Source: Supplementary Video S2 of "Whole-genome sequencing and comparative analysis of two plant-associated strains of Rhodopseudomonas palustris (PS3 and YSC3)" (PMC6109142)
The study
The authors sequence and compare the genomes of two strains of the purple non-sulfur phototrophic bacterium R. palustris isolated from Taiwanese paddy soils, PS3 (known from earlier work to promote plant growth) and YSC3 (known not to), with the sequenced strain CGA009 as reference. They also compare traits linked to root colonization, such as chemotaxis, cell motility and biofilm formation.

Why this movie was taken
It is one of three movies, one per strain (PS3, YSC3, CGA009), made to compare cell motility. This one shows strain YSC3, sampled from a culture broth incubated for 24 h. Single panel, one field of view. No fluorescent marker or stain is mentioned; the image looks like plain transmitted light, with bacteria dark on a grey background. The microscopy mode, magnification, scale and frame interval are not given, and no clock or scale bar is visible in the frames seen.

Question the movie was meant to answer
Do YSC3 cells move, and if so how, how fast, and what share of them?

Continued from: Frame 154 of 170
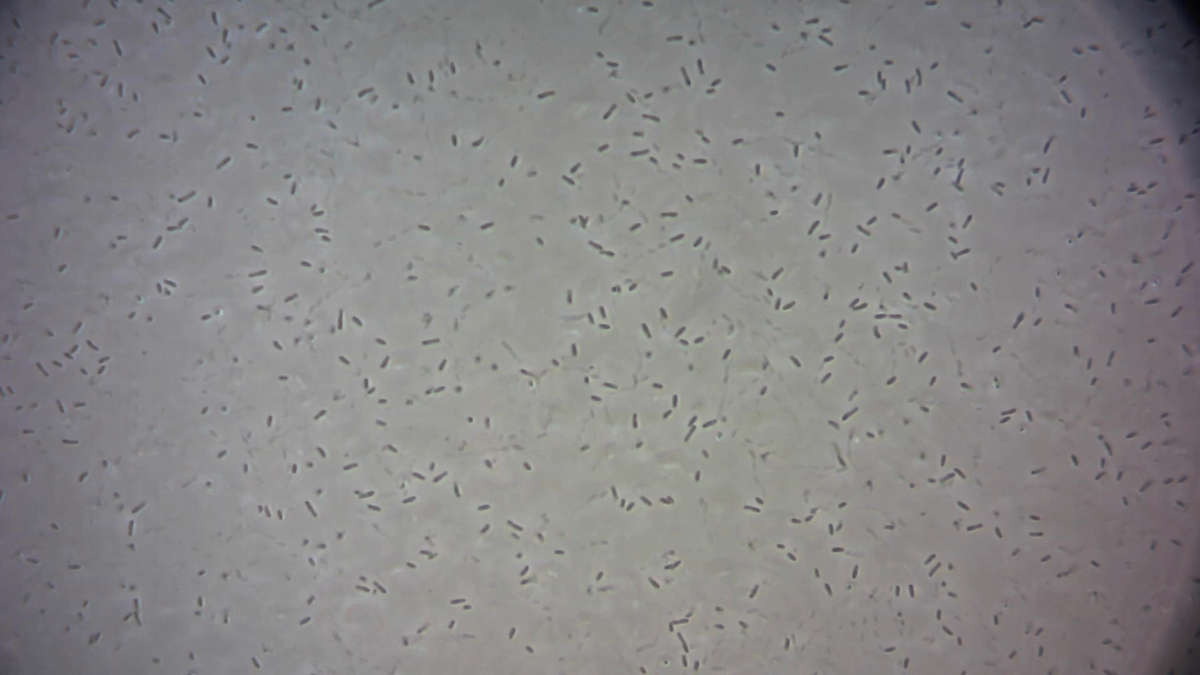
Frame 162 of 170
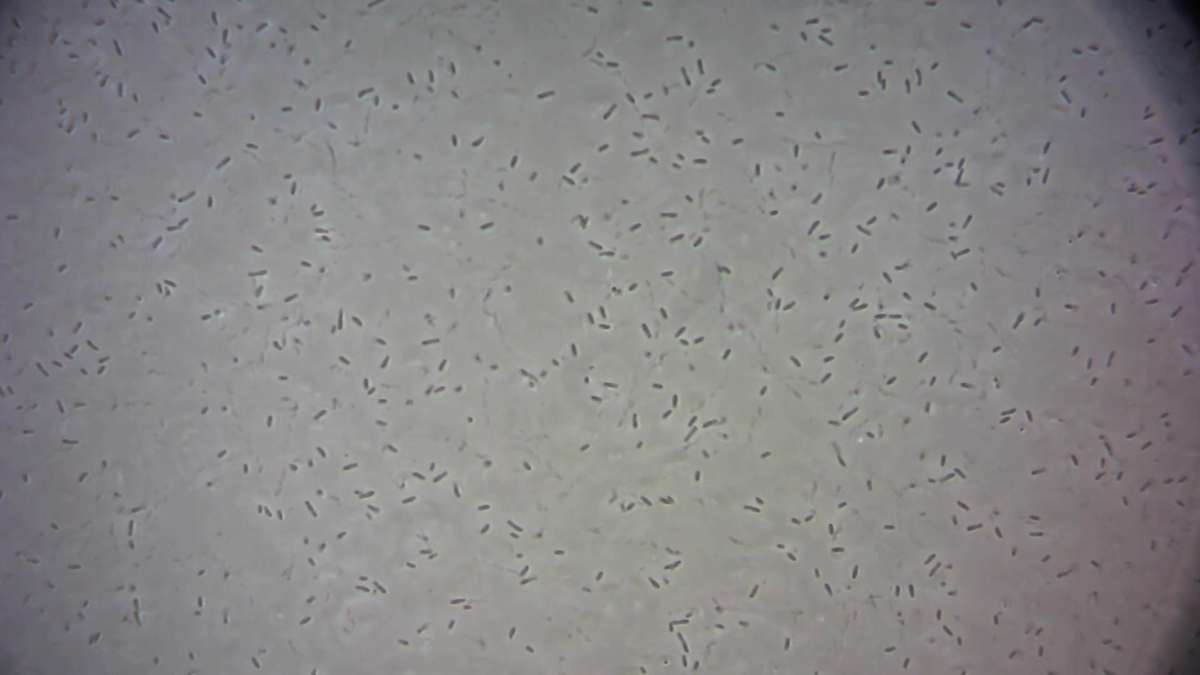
YSC3's swimmers keep passing among a settled majority that holds place and angle, while one held cell on the left moves again. Just below the fixed, nearly level rod, the cell that had stopped there rises slowly from slanted toward upright about the same spot. It now turns slowly and in the opposite sense to its earlier rotation. The change of sense would fit a flagellar motor running the other way, but slow drift of a loosely held cell or the pull of a passing swimmer could also do it. The slanted rod above stays in place.

To its right, the smears beside the upright rod give way to crooked trails that change course between frames while that rod stays put, which fits passing or briefly lingering swimmers. New long trails also cross gaps above and near the centre, in differing directions. The bent form persists, and no net settling or release is clear.

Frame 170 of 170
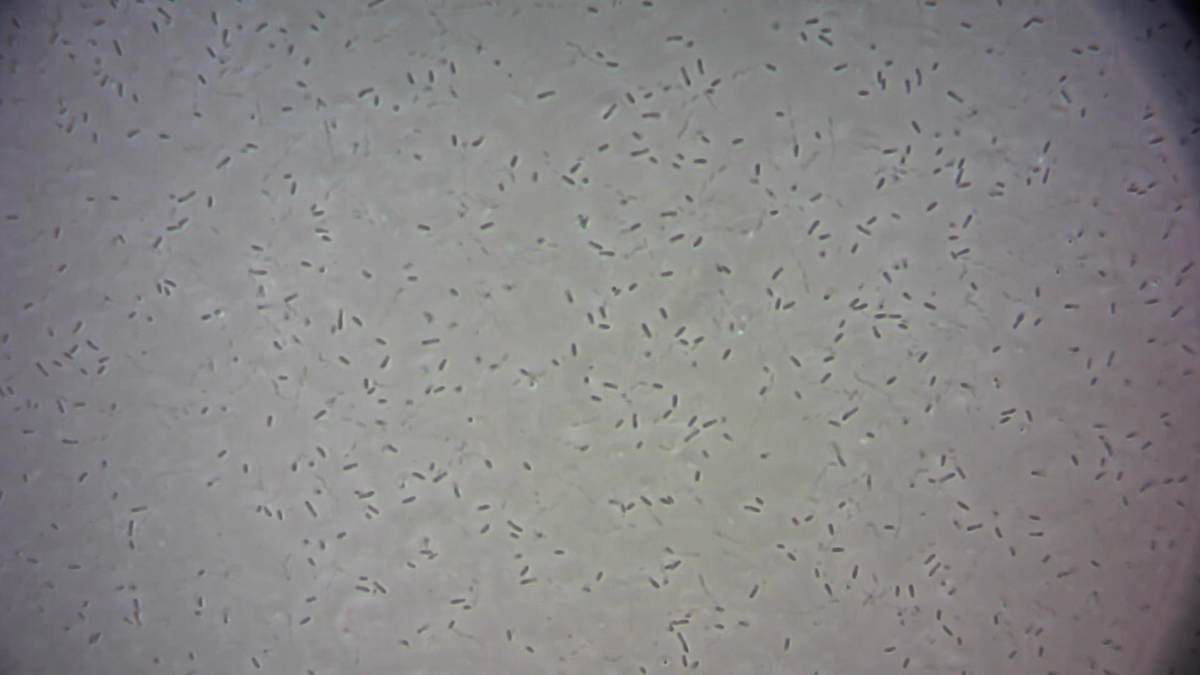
YSC3 ends the movie as it began, with a settled majority and a motile minority, and no large net shift between them. Below the nearly level rod on the left, the held cell passes upright and ends as a faint, partly upright smear, because it is still changing angle about the same spot, while the rod above stays fixed. New cells also arrive around it. Crooked trails build up farther down among rods that hold their places, and new trails run at varied angles elsewhere. Near the centre, a smear has become a compact rod, perhaps a held cell coming to rest or one uncovered as a swimmer left. Low on the left, the tethered rod is still turning the same way after nearly four full turns over the movie. The bent form persists.

So YSC3 cells do swim: about a fifth to a third of those in focus advance steadily, by a little under one rod length per refreshed image, alongside firmly held cells and tethered ones with working motors. Absolute speed cannot be given without a clock and scale, and settled cells may simply be adhering swimmers, so a low count would not prove poor motility.

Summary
YSC3 behaves as a mixed population throughout: most visible cells are settled, while a motile minority swims between them. R. palustris is known to swim by ion-driven flagellar rotation and to produce both motile daughters and cells that can adhere; neither flagella nor attachment structures are resolved here. The camera blends each refreshed image, about one every two frames, with earlier ones, so each wavy trail is a fading string of one swimmer's recent positions. Followed step by step, swimmers advance a little under one rod length per refreshed image on smooth paths with no common heading, past fixed neighbours. Most settled rods hold: about three quarters of those settled at the start have a settled rod at the same spot at the end. A third kind of cell stays anchored but turns, at about a dozen sites. One rod low on the left makes nearly four turns in one direction over the movie; another, below a level rod on the left, turns until about frame 136, stops, and later drifts back the other way. Small exchanges occur: a short rod leaves near frame 100, and several cells gather on the left from about frame 114 and mostly go by frame 148. Only frame numbers can be given as times.

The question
YSC3 cells do move. Roughly a fifth (by net displacement) to a third (by failure to stay in place) of the cells in focus are swimming, and this changes little over the movie. They swim independently: displacement grows almost in proportion to elapsed time over a few images, unlike Brownian motion, and headings are mixed, unlike flow. Paths are long and gently curved, about three quarters bending the same way, which fits flagellar swimming close to glass (PMC5155295). No reversal was caught among 278 followed swimmers, though a sharp one could break a track. Speed is about 0.8 to 0.9 rod length per refreshed image; absolute speed needs a clock and scale. The share applies to the focal plane, where settled cells are over-represented. In the companion movies, the same counting gives more swimmers for PS3 (about a third to a half), with a similar step, and practically none for CGA009 before its field slides sideways. YSC3 is therefore clearly motile, and differs from PS3 here more in share than in speed. One field per strain cannot show whether that difference is general.

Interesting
First, anchored cells that keep turning one way probably have running flagellar motors, so part of the settled population is still able to swim and the swimming share understates it. Confidence is high for the slow, fully followed rod and moderate for fast spinners, whose direction could be misread between images. No cell in the CGA009 movie turns like this. Motor-disabled mutants filmed at high frame rate would test it.

Second, attachment seems to be graded: cells pivot, stop, or leave (frames 100, 136 and 144 to 148). This could be surface testing before firm adhesion, a step relevant to root colonization. Confidence is moderate, since a change of depth can mimic departure. Longer tracking of labelled cells with adhesin mutants would test it.

Third, settled and swimming cells may be mothers and swarmer daughters, or one type in two states. Pivoting and departing cells favour some overlap, but confidence is low. Flagellar staining and lineage tracking through budding would decide.

